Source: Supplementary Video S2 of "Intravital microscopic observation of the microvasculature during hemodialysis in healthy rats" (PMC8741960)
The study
The authors build a miniature dialyzer for small animals, dialyze healthy, isoflurane-anaesthetised male Wistar Kyoto rats, and film the microvessels of a surgically exposed hind-limb muscle (extensor digitorum longus, EDL) at baseline, during a sham circuit and during dialysis.

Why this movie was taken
It accompanies Fig. 2B, a baseline recording before dialysis starts. One greyscale panel, no fluorescent label: the muscle is trans-illuminated and filmed through a 450 nm/20 nm band-pass filter, used to enhance the visualization of red blood cells, which absorb this light and look dark. Recordings in the study last 60 s at 30 frames per second; this file has 447 frames, and its playback speed and the part of the recording used are not stated. No clock or scale bar is visible. Fig. 2 has a full field (233 × 373 µm) and a cut-out (93 × 149 µm); the legend is ambiguous about which one this is, so the scale is unsure.

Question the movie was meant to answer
Can blood flow be observed in the microvessels of the exposed muscle, and in which vessels is it seen?

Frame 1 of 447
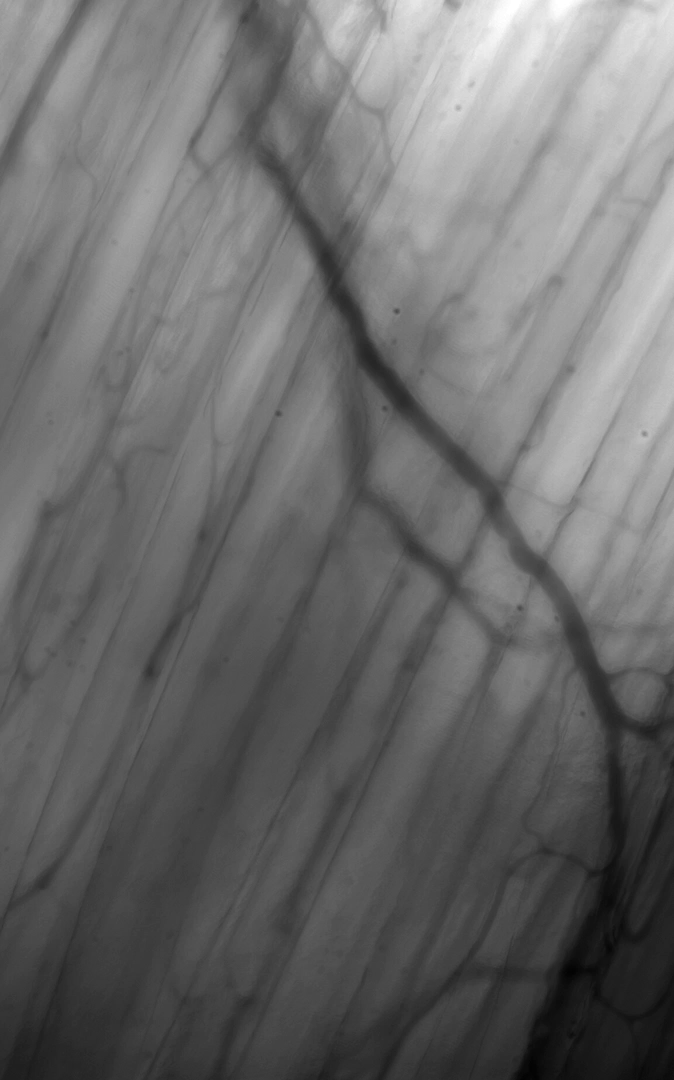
This is a living hind-limb muscle, the EDL, with the vessels that feed and drain it. Its long contractile fibres lie side by side as parallel bands, and thin vessels, probably capillaries, run lengthwise in the grooves between them with occasional cross-links, which keeps diffusion distances for oxygen short. A wider vessel cuts obliquely across the fibres, gives off side branches and joins small loops. In skeletal muscle generally, arterioles set how much blood enters such a network, red cells squeeze through capillaries nearly in single file, and venules collect them.

Haemoglobin supplies the contrast, so the unbroken dark column in the oblique vessel means it is packed with red cells. The paler companion branch and the faint thin vessels hold less haemoglobin along the light path or lie out of focus, so they cannot be called empty.

The rat is anaesthetised and not yet dialysed, so this is the reference state for asking later whether dialysis disturbs muscle perfusion. The vessels are filled and continuous, with no obvious bleeding, but one frame cannot show whether blood moves, or in which direction. The oblique vessel could therefore be an arteriole or a venule; whether flow converges or diverges at its branches should help decide.

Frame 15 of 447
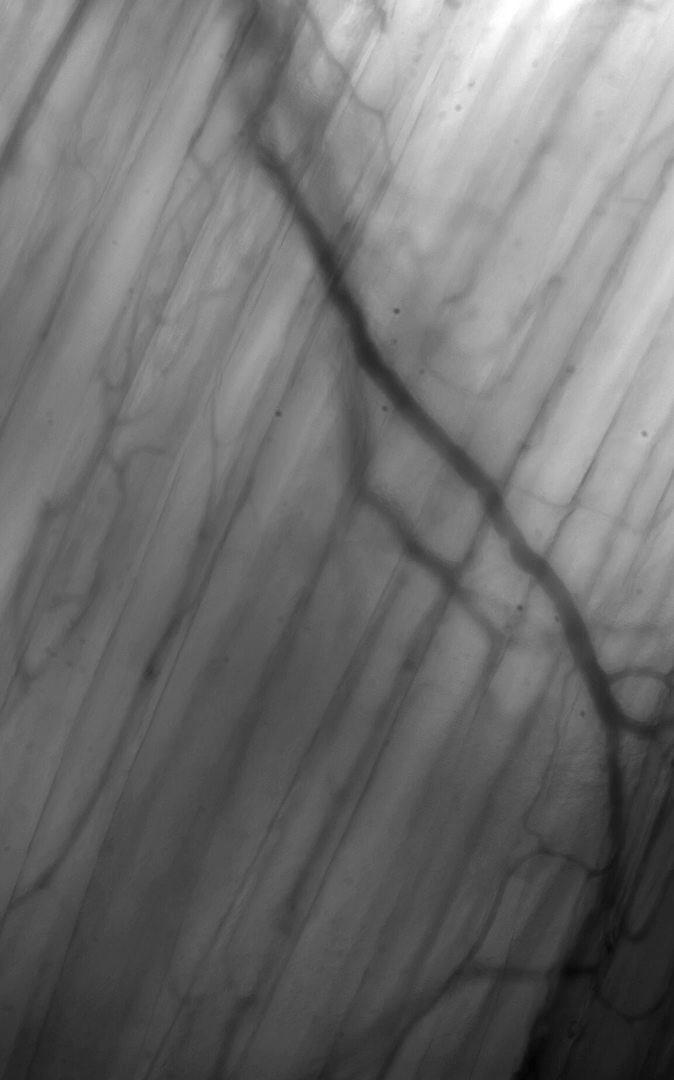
Red cells are flowing through the thin vessels, in groups separated by plasma. In the lengthwise capillary left of the pale companion branch, a dark train leaves the long dark stretch early and runs along the fibres toward the upper end of the oblique vessel, in only a few frames, so what remains by the end is a small spot. In a lengthwise capillary below the companion, a pale plasma gap with cells behind it runs up toward the companion. The straight capillary beside the oblique vessel's upper end also carries pale gaps, upward.

The oblique vessel holds its calibre, but its column is not still: faint density bands sweep from its lower end toward its upper end. Beside its upper stretch, a pale body creeps the same way, far more slowly than the cells around it. It does not absorb like a red cell, so it is probably a leukocyte slowed at the wall.

In other tissues such rolling is frequent in venules and rare in arterioles (PMC4208634), and blood here moves from capillaries toward larger vessels. A venule is therefore the likelier reading. The whole field brightens briefly in the last frame, so slight paling everywhere then is not loss of cells. The small round dots hold still and are not flowing cells.

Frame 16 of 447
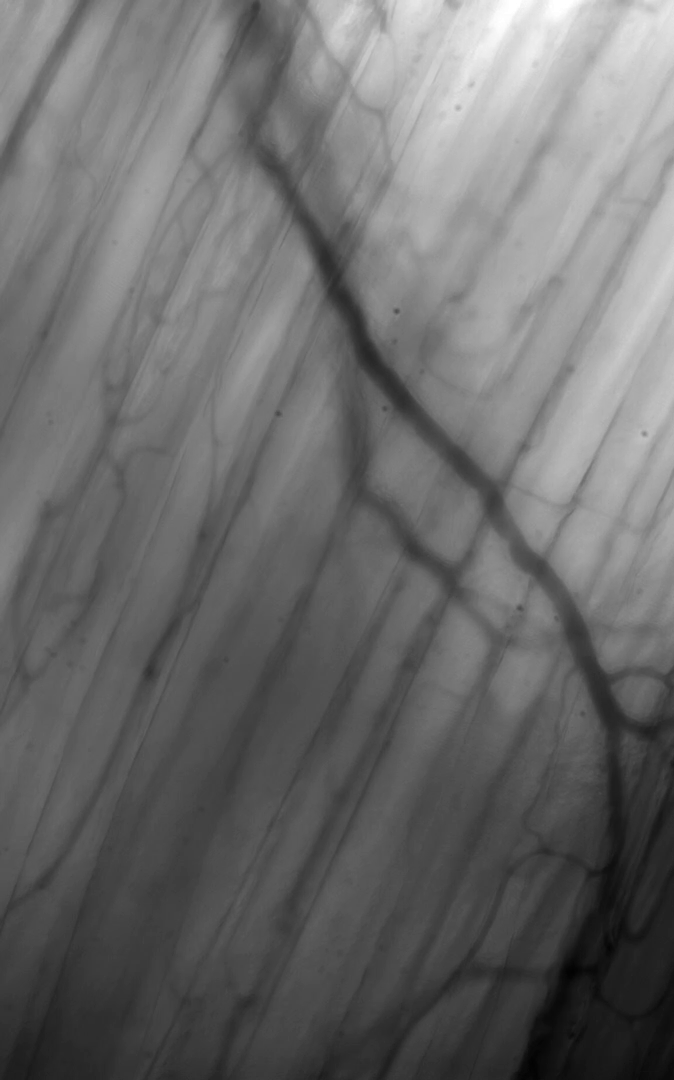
Red cells advance by one step through the capillaries while the larger vessels stay filled. The small changes lie along vessel paths, as dark and pale pieces that shift while the fibres between them stay the same, which fits cell groups and plasma gaps moving on rather than tissue moving. In a lengthwise capillary on the brighter side of the oblique vessel, near its short cross-link, a faint stretch becomes somewhat darker, as an arriving group would produce.

The oblique vessel and companion also look slightly darker, but the previous frame was briefly brighter over the whole field, so this is not a gain of red cells. One step cannot give a direction by itself, yet its size agrees with the flow already followed. If the frames are 1/30 s apart and the larger of the two possible fields applies, capillary cells cover roughly one to three cell lengths per step, so no single cell can be recognised again in a fast vessel.

Calibres are unchanged, and nothing weakens the venule reading.

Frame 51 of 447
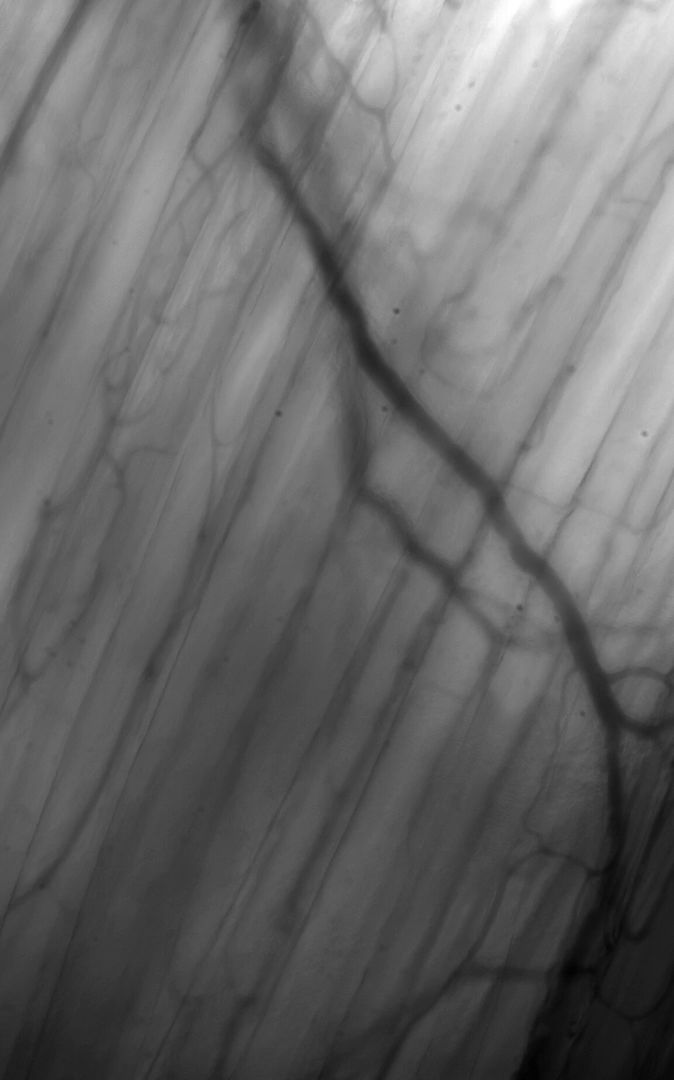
Red cells keep streaming through the small vessels in uneven groups, and now a branch can be seen emptying into the oblique vessel. A pale plasma gap enters the fine arch at its outer limb and reaches the oblique vessel a few frames later, and a second gap repeats the same course. A gap also crosses the upper arm of the small loop, and dark trains again run up the lengthwise capillary left of the companion. Flow that converges on the oblique vessel, with pale bodies still creeping along its wall, makes it a collecting venule.

Far to the left, one lengthwise capillary holds mostly plasma at first, with single red cells passing up it, and then fills with a continuous column.

Midway the whole field softens, fibres and vessels together, and has largely sharpened again by the end. A slight shift in depth is the simplest cause, so the general fading of the curved vessels on the brighter side then says little about their cells. A separate sideways twitch of well under a micrometre comes and goes early in the interval, probably one breath.

The venule and its companion keep their calibre, so no change in tone is evident.

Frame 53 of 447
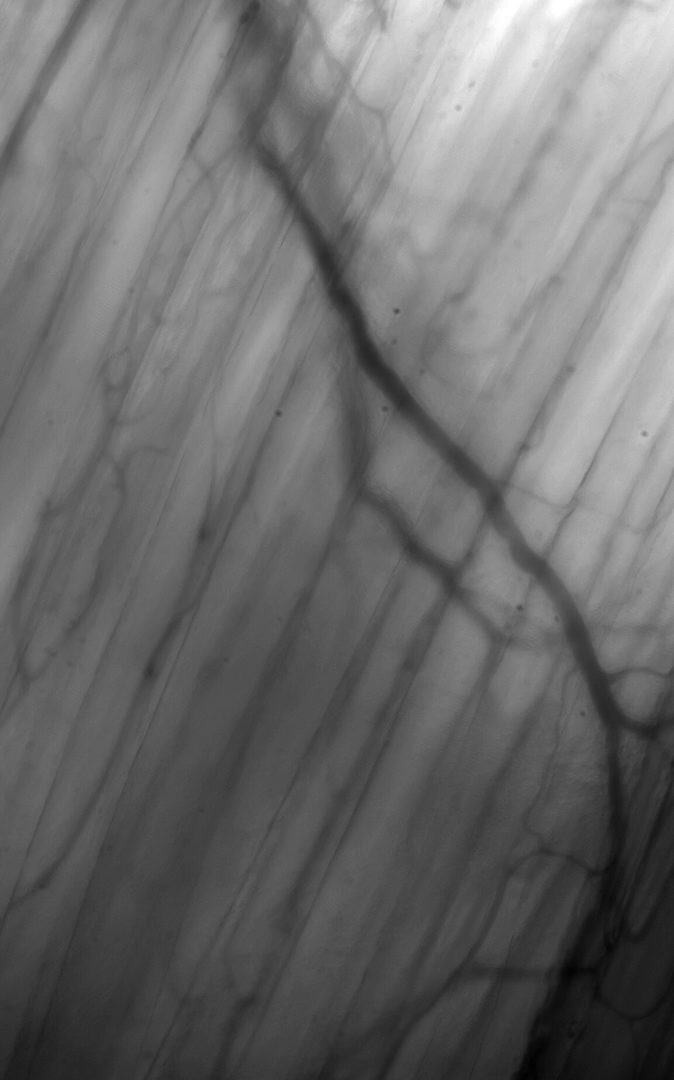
Plasma gaps are passing through several small vessels at once. The clearest is in the fine looping vessel beside the upper end of the venule, whose dark line pales over both frame steps as cell-poor plasma enters it. The upper arm of the small loop thins and pales in the same two steps, while a dark spot in a lengthwise capillary left of the companion becomes more distinct as a group of cells arrives. Opposite changes in neighbouring paths, with the fibres beside them almost unchanged, are what independent streams of red cells and plasma would give. A depth shift is a poor explanation over so short a step.

The venule pales slightly along its length, as a less dense stretch of its column would do, while its width stays the same. The thinned loop arm is therefore a thinner column of cells, not evidence of a constricted wall. Two steps are too few to add a direction, but the losses lie in vessels already known to carry flow.

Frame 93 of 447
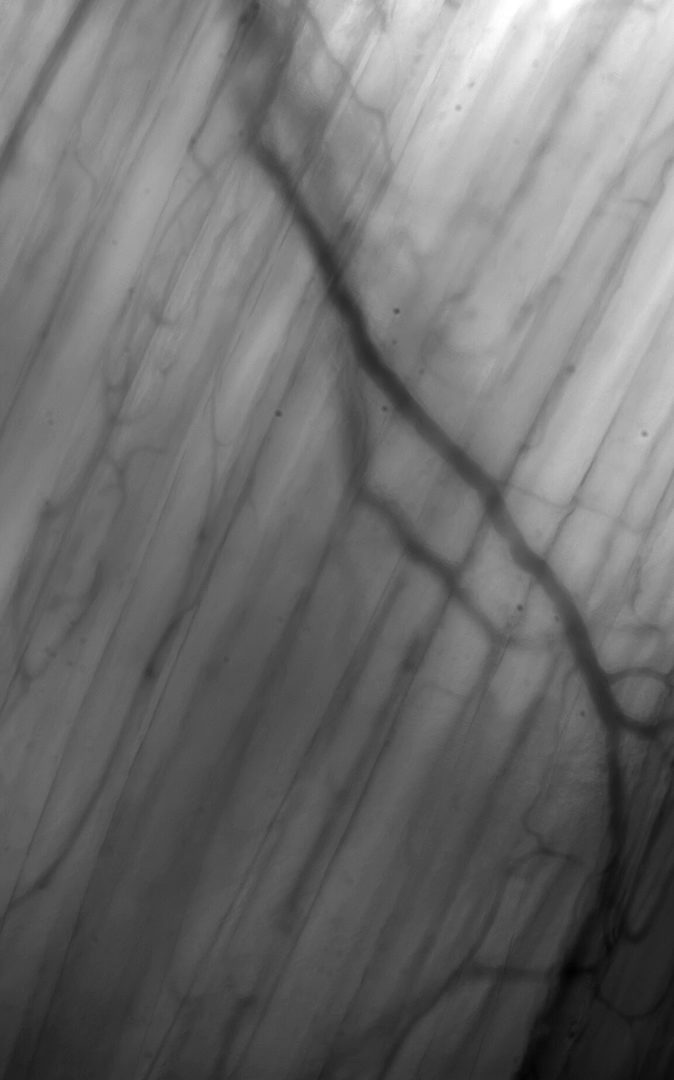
The main event is a long train of red cells running up the lengthwise capillary left of the companion. It emerges from the capillary's dark, blunt lower end, and its front advances frame by frame past the compact spot, along the thinner stretch above and toward the upper end of the venule, with plasma ahead of and behind it. That blunt end is therefore a place where the vessel rises from depth, not a plug.

Late in the interval the thin curved capillary near the small loop, until now almost free of red cells, becomes distinct because a train enters from the small-loop end and creeps toward the crosswise vessel, about ten times more slowly. The far-left lengthwise capillary turns plasma-rich again, with separate red cells moving up it.

The small loop's upper arm carries two gaps and then a dense group. A plasma gap crosses the fine arch and reaches its link to the venule in the last frame, so that the dark link disappears. None of these fadings lasts, so they are intermittent supply rather than closure.

One brief sideways twitch recurs, about as long after the previous one as a breath would be. A pale body beside the lower venule hardly moves, as a leukocyte held at the wall would. Calibres are steady.

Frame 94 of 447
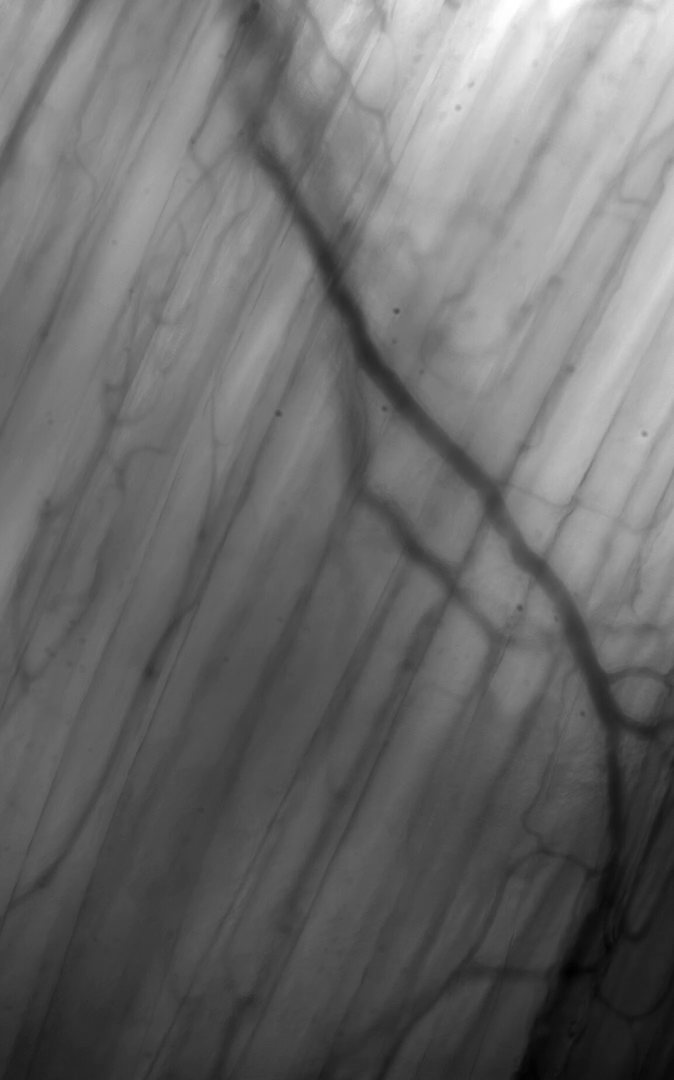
A plasma gap has just cleared the fine arch. Its dark link to the venule, lost in the previous frame, returns in this single step, as expected once the gap has drained into the venule and red cells follow. The thin curved capillary near the small loop fills a little further toward the crosswise vessel as its train of cells creeps on.

Left of the venule, short cross-links and curved capillaries darken in places, while the fibre edges around them stay almost equally sharp. Arriving red cells therefore explain this better than a new depth coming into focus. The muscle does begin another small sideways twitch in this step, a fraction of a micrometre, too little to swap one layer of vessels for another. It follows the last one at about the same interval as before, which suits breathing and not the much faster heartbeat.

The venule and companion keep their calibre and filling, with no sign of changed tone.

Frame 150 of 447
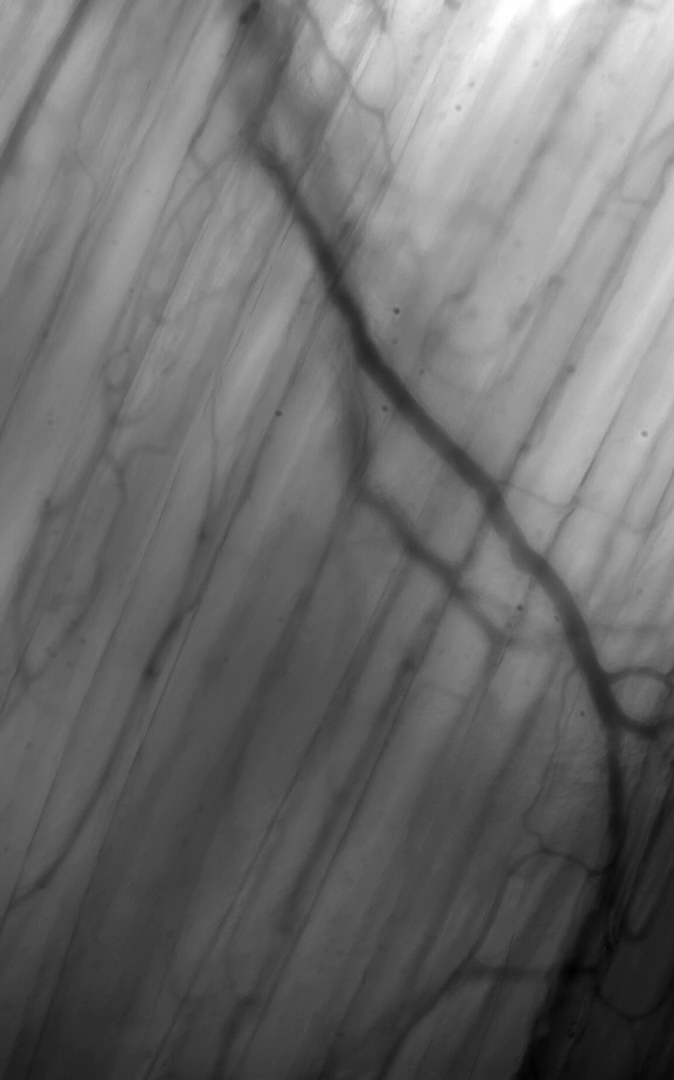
The thin curved capillary near the small loop empties again because its train of red cells reaches the crosswise vessel and passes on; the crosswise vessel darkens as the train arrives. From there cells run toward the venule, so this capillary is one of its slow, intermittently supplied feeders. What looked like fading was the tail of the train leaving.

Elsewhere supply stays patchy. The far-left capillary refills, pale gaps climb the straight capillary at the venule's upper end, and gaps cross the arch toward the venule. In the lengthwise capillary below the companion, and in the one to its left, cell groups and gaps keep running up, so a long dark stretch shortens to a spot as its cells move on. Left of the venule, a ring of capillary becomes readable as cells pass through it.

Along the venule, pale bodies creep up the wall at about a hundredth of the speed of the red column, probably rolling leukocytes. The sideways twitch recurs twice, evenly spaced, as breathing would. The venule and companion hold their calibre.

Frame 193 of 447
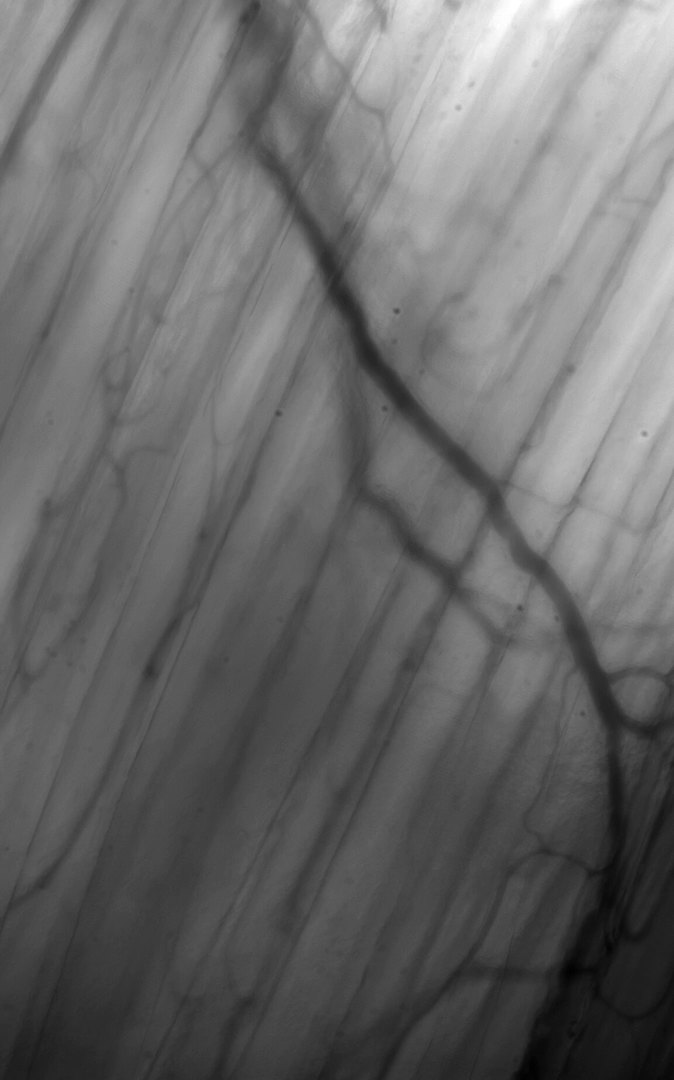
Red cells keep draining through the capillary bed toward the venule in uneven groups. In the lengthwise capillary left of the companion, a compact dark train runs up from the blunt lower end late in the interval, and the compact spot fades after it has passed. A pair of separate red cells crosses the otherwise cell-free thin curved capillary, again from the small loop toward the crosswise vessel. In the curved vessel on the brighter side, dense and pale stretches travel down the outer limb, round the bend and along the inner limb, so its changing contrast is flow.

Left of the venule, plasma gaps pass through the small ring and its cross-links, which look darker and more tangled when filled and open when a gap has gone by. The ring shows no lasting loss.

The sideways twitch comes once, at the spacing of the earlier ones, so its rhythm is now clear. Breathing is the likely driver. A probable leukocyte keeps creeping up the middle stretch of the venule. The venule and companion keep their calibre, and nothing suggests that supply to the bed is being adjusted.

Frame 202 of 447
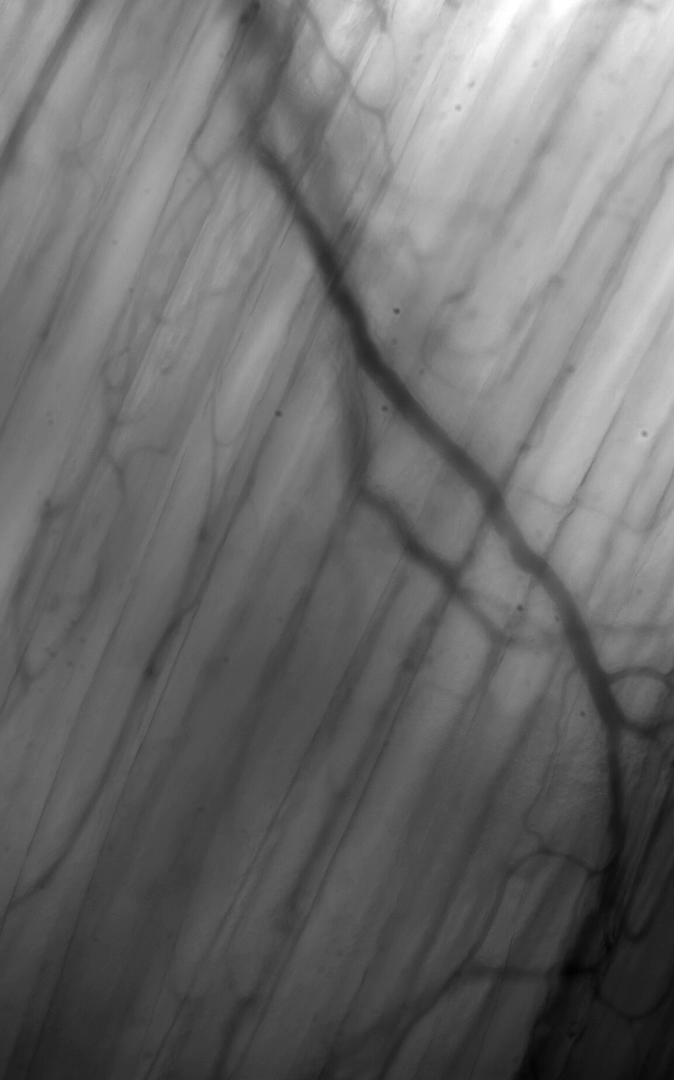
The pattern of flow does not change over this short interval: cell groups and plasma gaps keep moving through the small vessels toward the venule. In the curved vessel on the brighter side, dense and pale stretches travel round the bend in the same sense as before, so the lower part of the bend ends paler because a sparse stretch has reached it. In the fine crosswise vessel, faint bands run from its outer end toward the venule, although its overall contrast falls.

The whole field begins to soften slightly toward the end, fibre edges included. The slight paling of the venule along its length and the fainter crosswise vessel may partly be this, and should not be read as a loss of perfusion. The softening is separate from the brief breathing twitch, which does not occur here.

The companion's faint lengthwise streaks fit its stream, which runs toward the venule's upper end in the rest of the recording so far. The venule and companion keep their calibre.

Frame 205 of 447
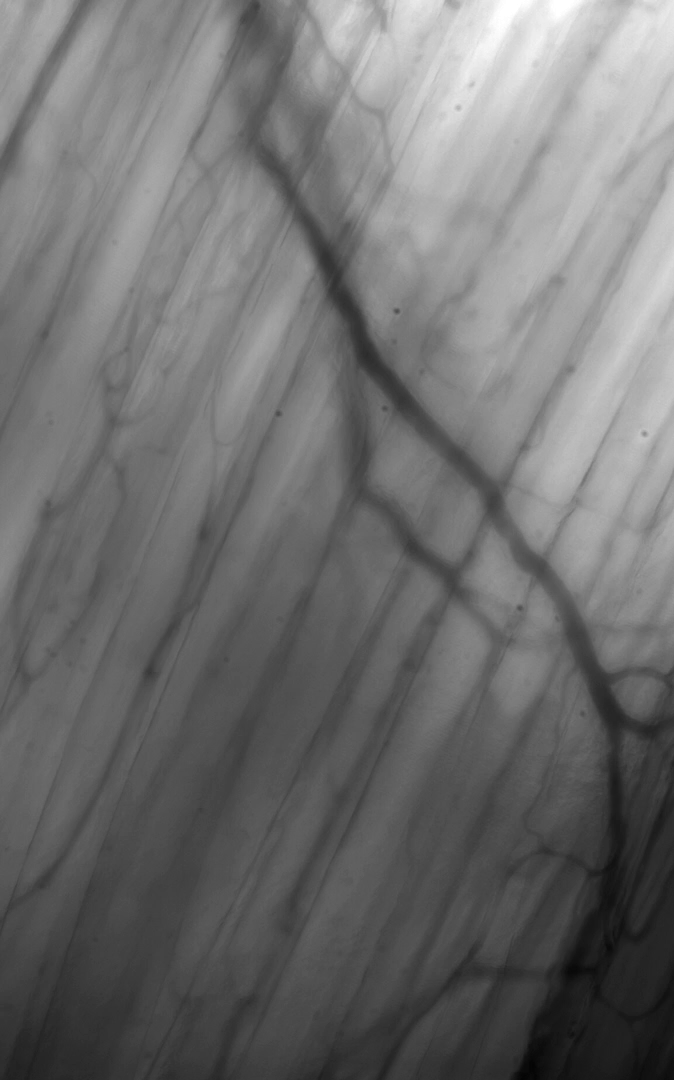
A plasma gap enters the outer limb of the fine arch and moves along it toward the venule, which is why that limb pales while its link to the venule is still dark. In the curved vessel on the brighter side, the dark patch on the upper bend fades because its cells travel on round the bend and sparser blood follows, leaving a shorter, paler stretch on the lower arc. Near the outer edge of the brighter fibres, a short oblique segment becomes clearer as cells arrive in it.

Left of the venule, a gap passes the small ring, and one capillary below it reads as more continuous while a neighbouring cross-link pales.

The field is also slightly soft in these frames and the last one is briefly brighter throughout. General paling, including that along the venule, therefore carries little meaning, but gaps that move along a path do. The venule and companion keep their calibre.

